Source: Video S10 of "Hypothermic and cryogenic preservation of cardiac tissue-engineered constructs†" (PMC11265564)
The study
The authors embed human iPSC-derived cardiomyocytes (90%) and human fetal cardiac fibroblasts (10%) in a gelatin-collagen hydrogel held by a hexagonal scaffold of polycaprolactone fibres. They store the constructs cold or frozen for three days and test their state after rewarming.

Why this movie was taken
It belongs to a comparison of cardiomyocytes of different differentiation age. Here the cells were put into the construct at differentiation day 14, cultured 7 days, fast frozen (DMSO medium, -80 °C isopropanol bath, then -150 °C for 3 days), thawed at 37 °C and filmed at D7+3, three days after rewarming. Single bright-field view, no stain or fluorescent marker; colour carries no information. The construct was kept warm at 37 °C. Beating videos lasted about 20 s. No clock or scale bar; the scaffold hexagons were designed with 400 µm sides.

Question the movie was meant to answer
Does the construct show any contraction, and if so where, how regularly and how well coordinated?

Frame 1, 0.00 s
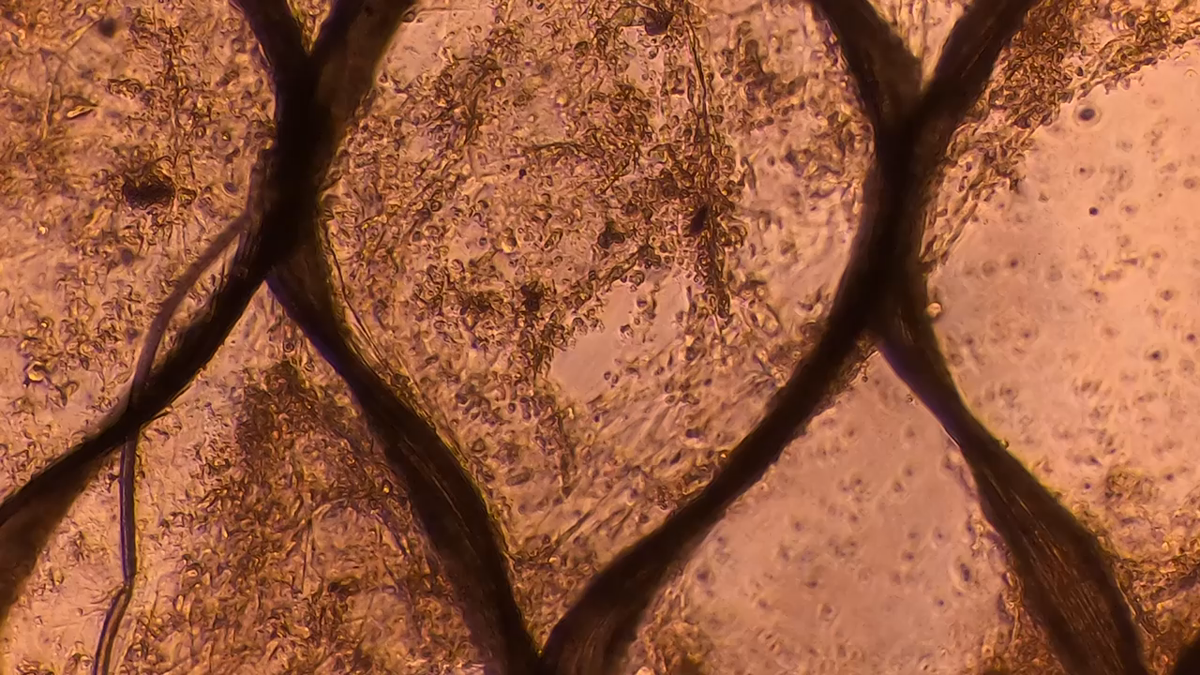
This construct is a small piece of engineered heart muscle: human iPSC-derived cardiomyocytes with about one-tenth cardiac fibroblasts, in a gelatin-collagen gel held by polycaprolactone fibres, the thick dark struts here. In working cardiac tissue, an action potential lets calcium into each myocyte, the sarcoplasmic reticulum releases more, and myosin shortens the sarcomeres; gap junctions pass the excitation on, while adhesions and matrix transmit the force. Young iPSC-cardiomyocytes usually pace themselves, so beating needs no stimulus. Freezing can break this chain through ice or osmotic damage to membranes, loss of cell contacts, or delayed death after thawing. The movie, probably of the day-14 cells three days after rewarming, asks whether the chain still works.

The cells are unevenly distributed. They form crowded networks in the central and left compartments, with elongated cells lined up beside some struts, where anchorage probably guides them. The right-hand compartments hold large areas of gel with only scattered, mostly rounded cells, which could reflect uneven seeding, gel compaction or cell loss after thawing. Continuous tissue is therefore likeliest to beat together in the dense regions, but a still bright-field frame identifies neither viability, cell type nor contraction. Only displacement that repeats and relaxes will.

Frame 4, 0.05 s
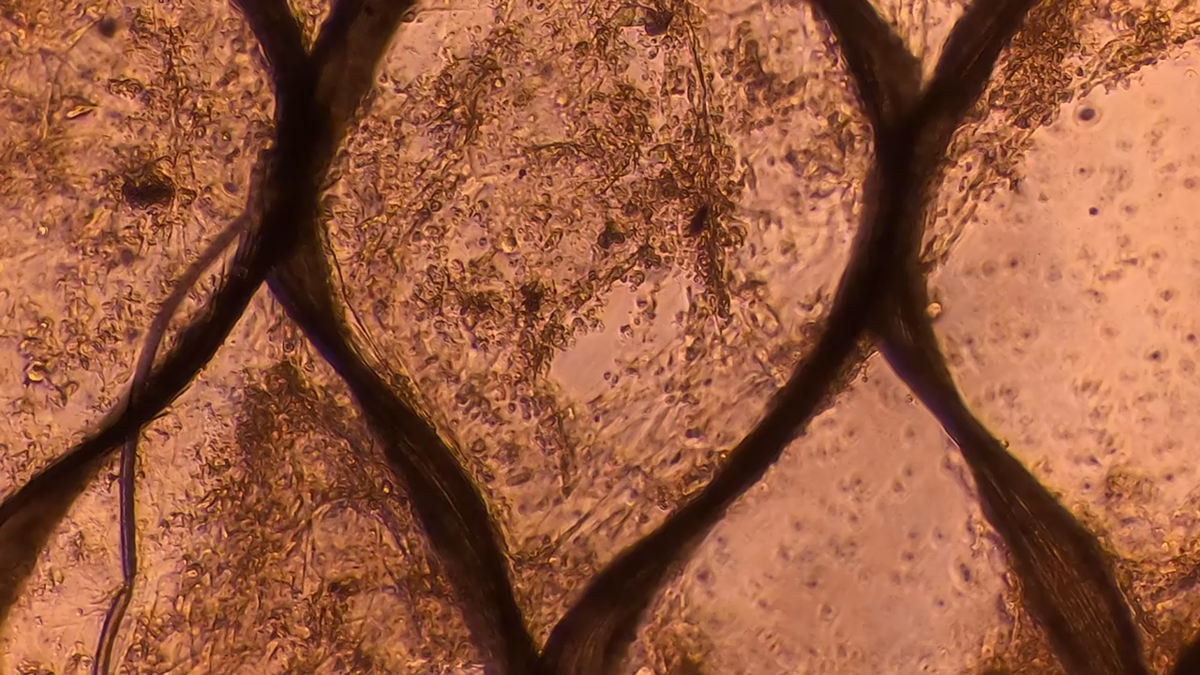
The myocytes show no detectable shortening over these 50 ms. The crowded networks in the central and left compartments, the elongated cells beside the struts and the rounded cells in the sparse gel all keep their positions, and the struts do not bend. The slight differences in the sparse right-hand gel are no larger than frame-to-frame image noise, and no neighbouring cells are pulled together.

This says little yet about survival after freezing. In other iPSC-cardiomyocyte cultures a twitch usually lasts a few hundred milliseconds, with spontaneous beats often a second or more apart, so living tissue could easily be resting between beats for this long. Myocytes that are dead, electrically silent or too weak to deform the gel would look the same. Telling these apart needs a stretch of the movie spanning several expected beat intervals.

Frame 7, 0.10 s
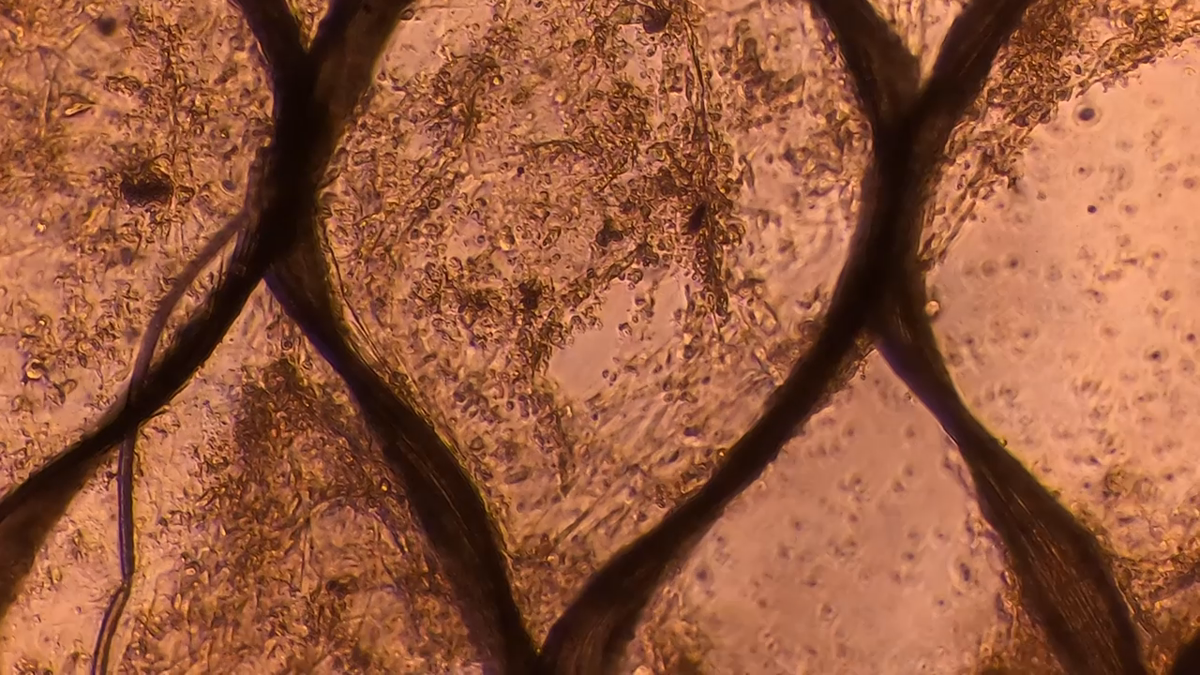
The myocytes show no contraction of their own at 0.10 s, but the whole construct has jumped by roughly 3 µm, if the hexagons have their designed size, toward the left compartments and the upper struts. The dense central network, both left compartments, the strut junction and the cells in the sparse gel move together by nearly the same distance, and neighbouring cells do not draw closer, as they would if sarcomeres were shortening locally.

A twitch in the dense network should be strongest there and fade toward stiff anchorage and cell-poor gel. Here crowded tissue, bare gel and thick fibres shift alike, so a knock to the stage or camera is much likelier than the onset of a beat. A shake should swing back within a fraction of a second and die away, whereas a beat should become uneven across the tissue. Survival and excitability after freezing remain undecided.

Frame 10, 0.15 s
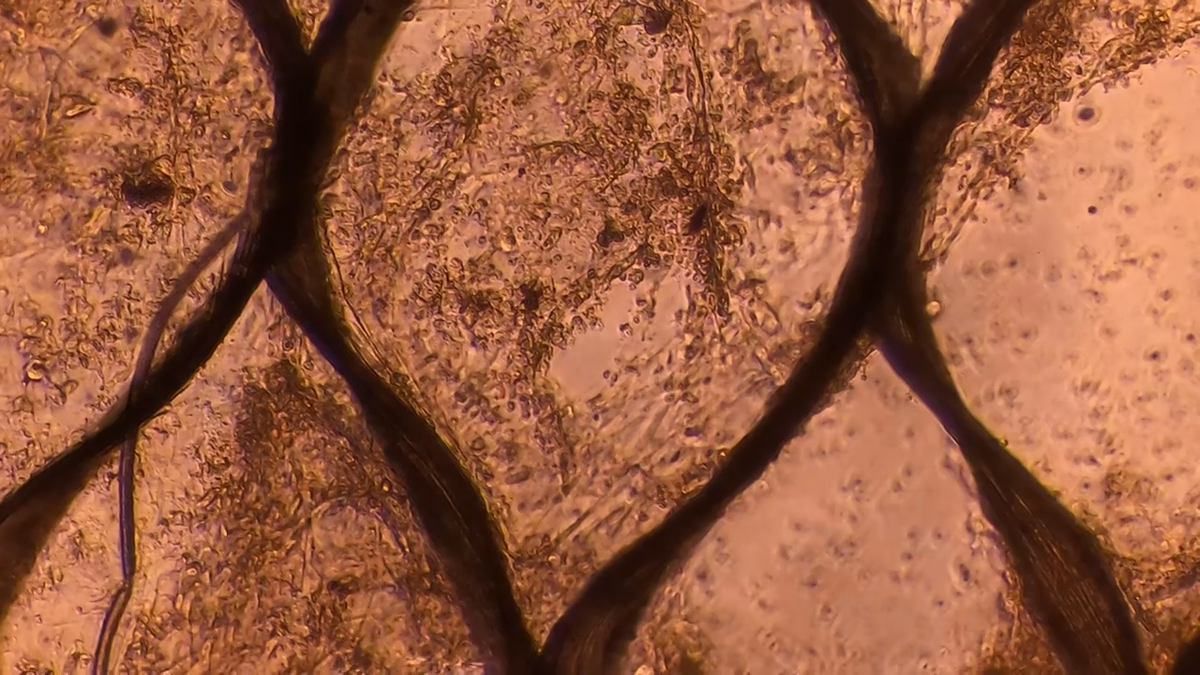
The myocytes still produce no measurable contraction of their own at 0.15 s. The construct is already swinging back: a little more than half of the shift seen at 0.10 s remains, and the central network, the left compartments, the strut junction and the sparse gel have all returned by similar amounts. The central network keeps its spacing, and the strut junction stays in place relative to the cells clinging to its edges.

This weakens the idea that a twitch had begun. A contraction would still be taking up load after 50 ms and would draw the dense network inward while cell-poor gel followed passively. A motion that peaks and begins to reverse this fast, equally in muscle, gel and fibre, is better explained by mechanical shaking. At 0.15 s the record is still shorter than a typical pause between iPSC-cardiomyocyte beats, so the lack of local shortening does not yet show that freezing abolished excitability.

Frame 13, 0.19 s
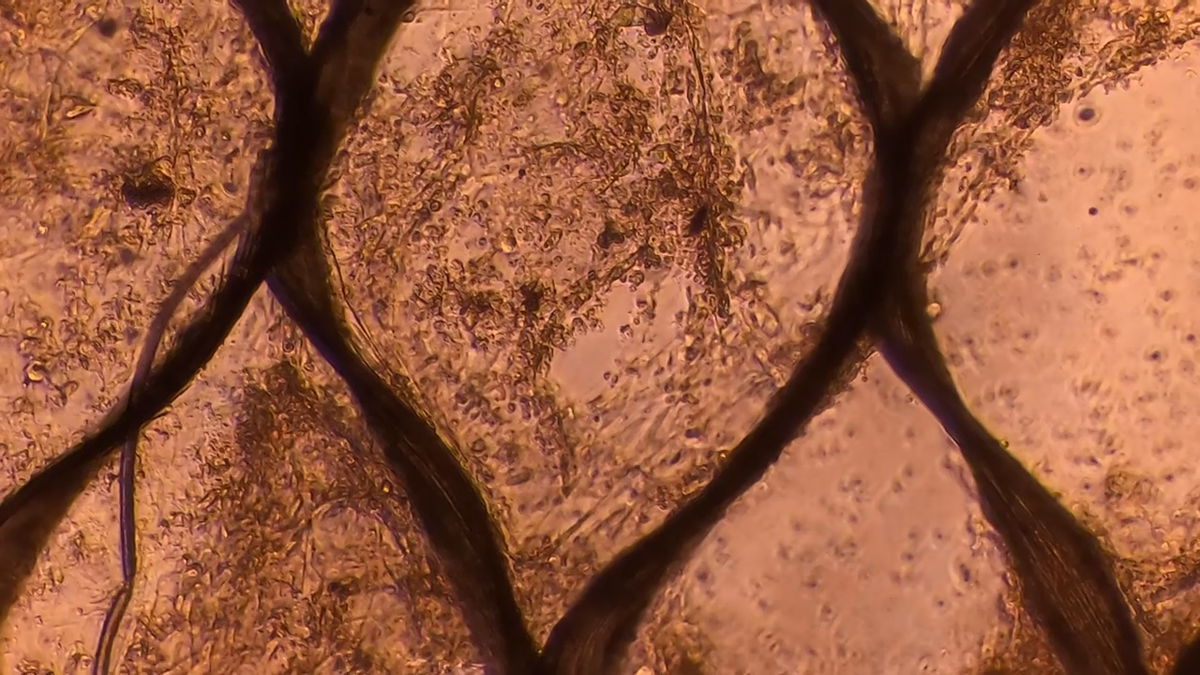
The myocytes show no local shortening up to 0.19 s, and the whole construct has swung back almost to where it started. The aligned, elongated cells running up to the strut between the central compartment and the sparse gel are well placed to pull on it. They nevertheless keep their spacing and length, and the strut keeps its curve. The rounded cells in the gel on its far side return with them, so no force is visibly being passed across.

The shift that appeared at 0.10 s has therefore reversed in less than 100 ms without ever becoming uneven, which is too quick and too uniform for contraction and relaxation of young heart muscle. The elongated cells may be fibroblasts, which spread along fibres without beating, so their shape alone does not show surviving cardiac muscle. The tissue could still be between beats, or have lost excitability, coupling or contractile strength after thawing.

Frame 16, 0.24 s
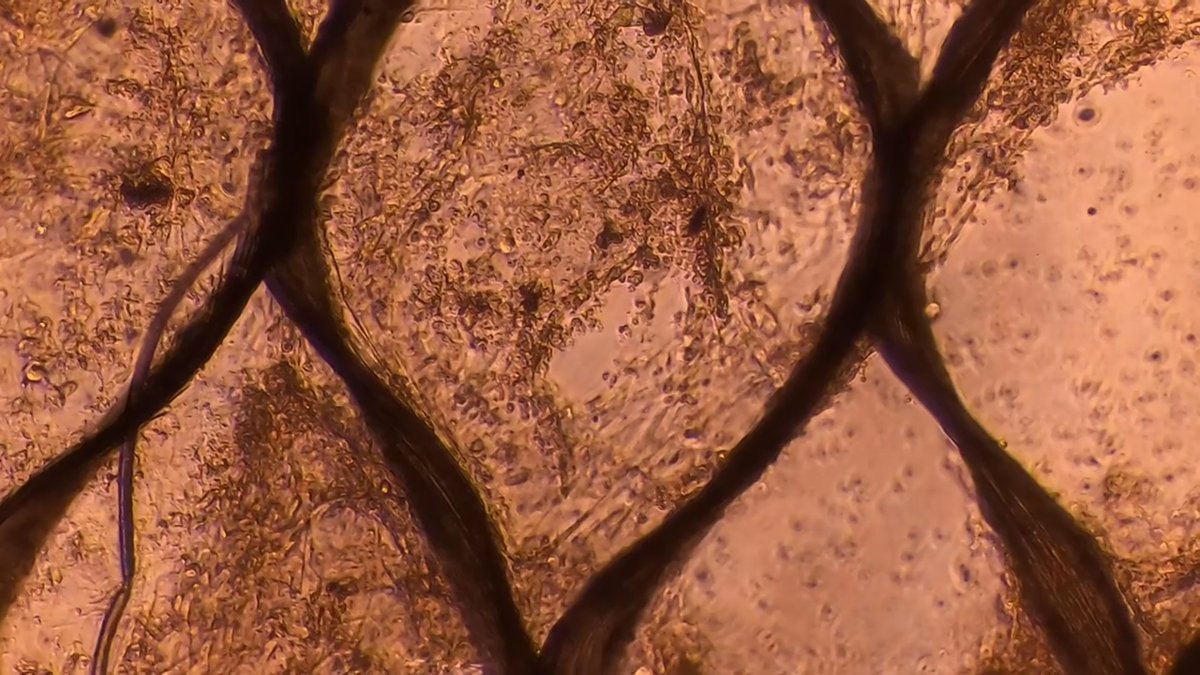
The myocytes still show no local shortening at 0.24 s. Around the strut junction between the central compartment and the sparse gel, the strut, the cells clinging to it and the rounded cells beyond have all shifted very slightly toward the central compartment. They moved by about the same amount, so neighbouring cells keep their spacing and the strut keeps its curve.

A twitch in the dense network could tow strut and gel passively in this direction, but the pull should be strongest near the contracting cells and fade with distance, squeezing or stretching the tissue between. The cells in the central network beside this strut shift along with it instead of drawing together, which fits movement of the whole construct or the camera better. If a beat has begun, the displacement should become uneven and then reverse over the next few hundred milliseconds. Excitability after thawing therefore remains unproven.

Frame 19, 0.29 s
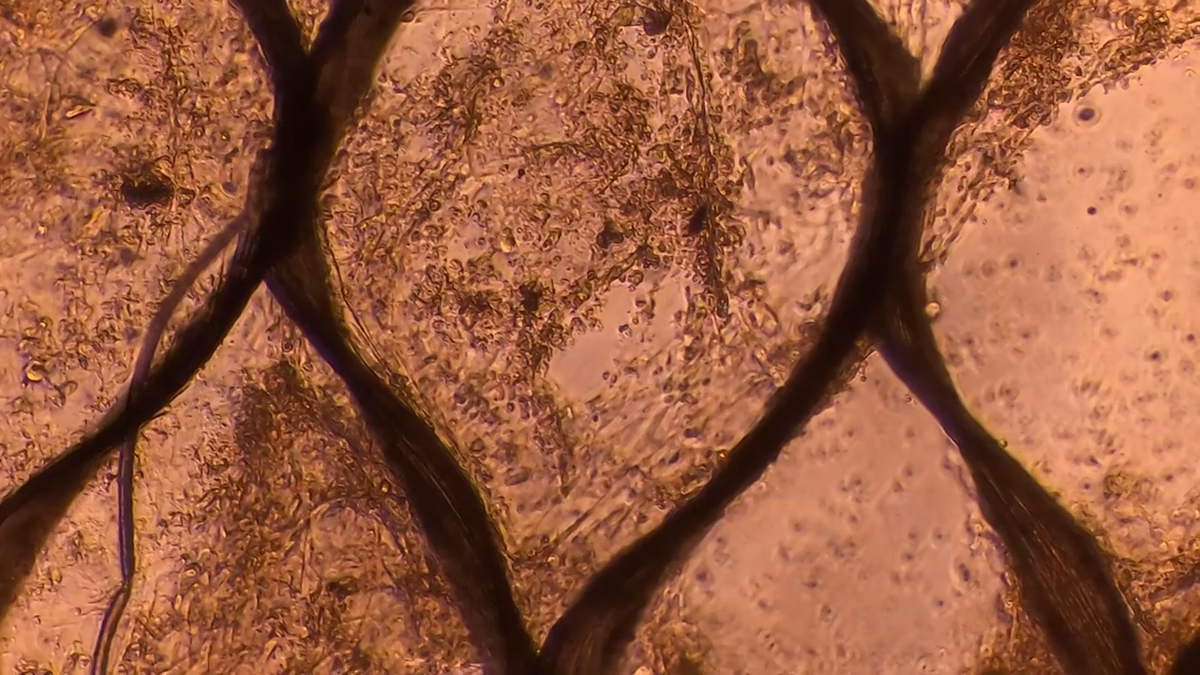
The myocytes still produce no measurable shortening at 0.29 s. The slight shift toward the central compartment seen at 0.24 s has neither grown nor become uneven. Beside the strut junction, the rounded cells stuck to the fibre edge, the scattered cells in the gel on both sides and the strut itself hold their positions within image jitter, and the neighbouring part of the dense network shows no clear inward pull.

If a twitch had begun by 0.24 s, sarcomeres would probably still be taking up load, and strain should now be building between the dense network and its anchorage. Its absence favours a small movement of the whole construct or camera as the cause of that shift. The cell-poor gel here could move only passively, so its stillness says little about survival. A pause between beats and lost excitability after thawing remain equally open.

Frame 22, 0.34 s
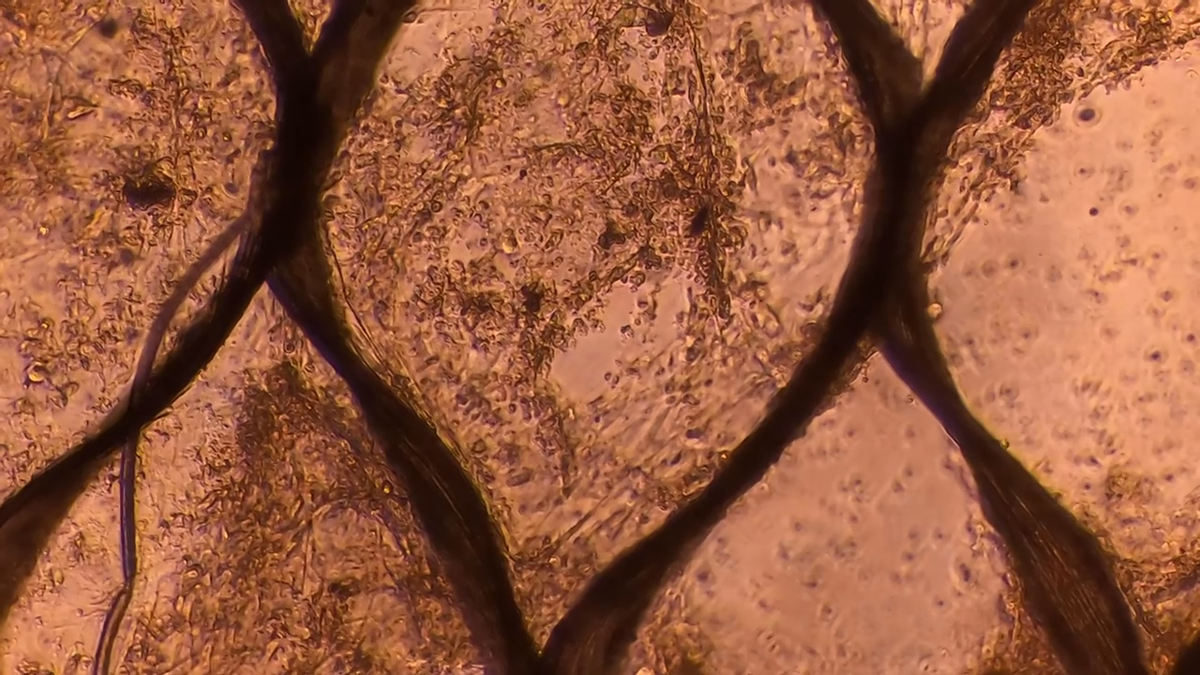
The myocytes still show no local shortening at 0.34 s, but the whole construct has shifted very slightly back, away from the central compartment and toward the sparse right-hand gel. The dense central network, the strut junction, the rounded cell on its edge and the scattered gel cells all move by about the same small amount, as do the dark cell clump and thin fibre on the far left. Spacing between neighbours is unchanged and the struts keep their curve.

This roughly reverses the shift at 0.24 s, and a reversal is what relaxation would also give. However, tissue relaxing here should lengthen most in the dense network and move least near firm anchorage, whereas this motion is uniform. Vibration or camera movement is therefore likelier. Muscle beating outside the field could perhaps tow the whole piece, which only a regular rhythm later would support. Excitability after thawing remains undecided.

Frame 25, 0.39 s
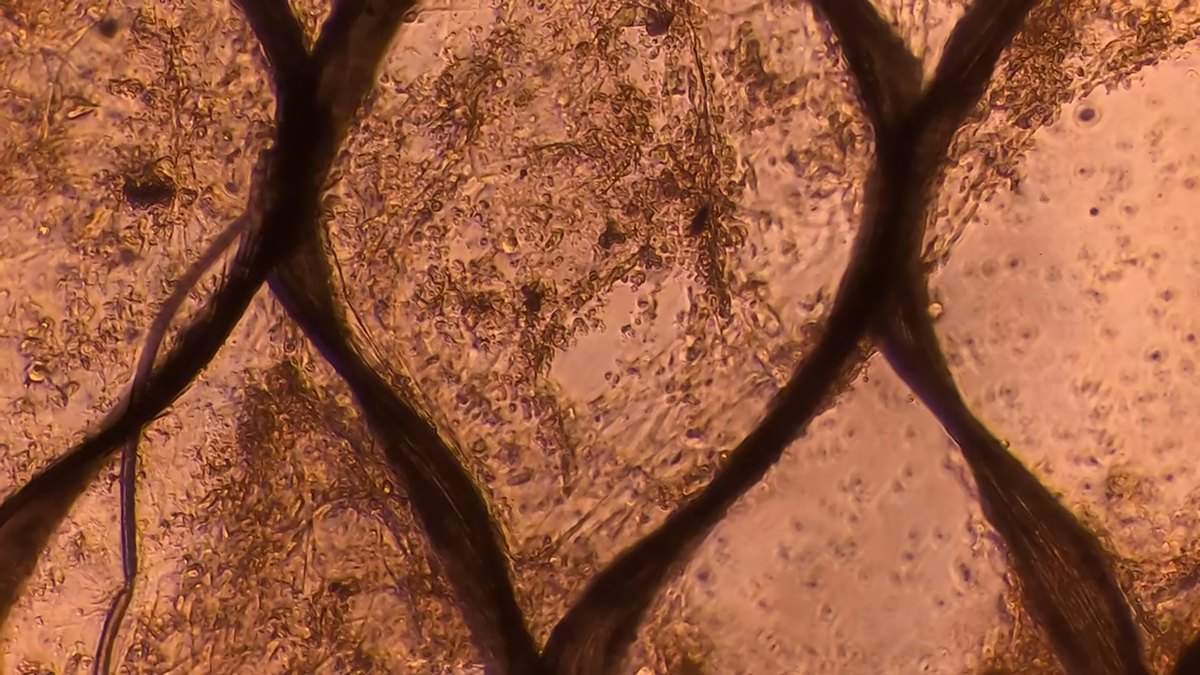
The myocytes still show no local shortening at 0.39 s, and the construct lies less than about 1 µm beyond its starting position, with the backward swing seen at 0.34 s nearly spent. Around the strut junction, the rounded cell on the fibre edge, the smaller one further down the strut and the scattered cells in the gel on both sides keep their spacing. The dense central network also neither draws together nor spreads out.

The whole construct has now swung back and forth since 0.10 s, with each swing smaller than the first and the same in muscle, gel and fibre. That is how a knocked stage or camera settles. In other iPSC-cardiomyocyte tissues a beat has a single rise and a slower recoil, and it does not oscillate at several cycles per second. These 0.39 s could still fall within one pause between beats, so lost excitability after thawing is not shown.

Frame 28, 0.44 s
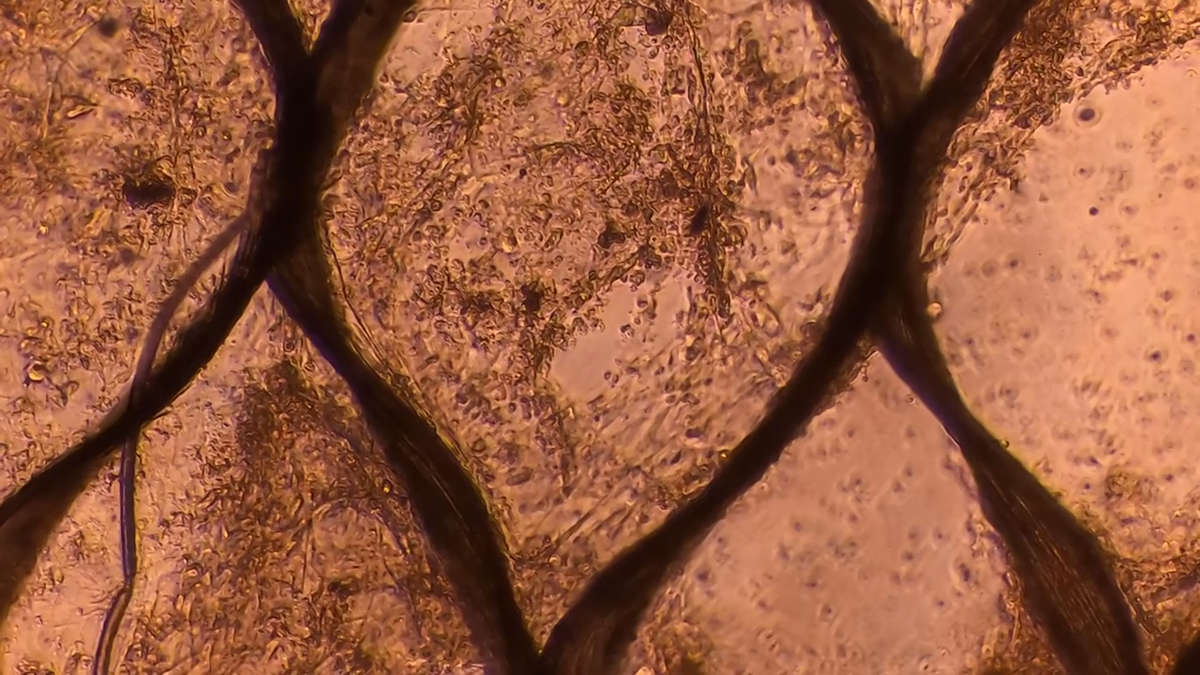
The myocytes still show no local shortening between 0.39 and 0.44 s, now also checked closely in the left compartments. There, the dark cell clump, the surrounding crowded cells and the dense patch below the strut junction keep their shapes and spacing. The only motion is a last settling of the whole construct by less than 1 µm.

The thin, loose fibre crossing the lower strut keeps its curve too. It is probably a stray polycaprolactone strand, and being much thinner than the struts it should bend under a weaker pull, provided the gel and cells grip it. Its stillness relative to its surroundings therefore suggests that the cells around it are not twitching with appreciable force at this moment, which the stiff struts alone could not show. The dark clump could be dead cells and debris or simply a thick, light-blocking aggregate. A pause between beats remains as possible as lost excitability or contractility after thawing.

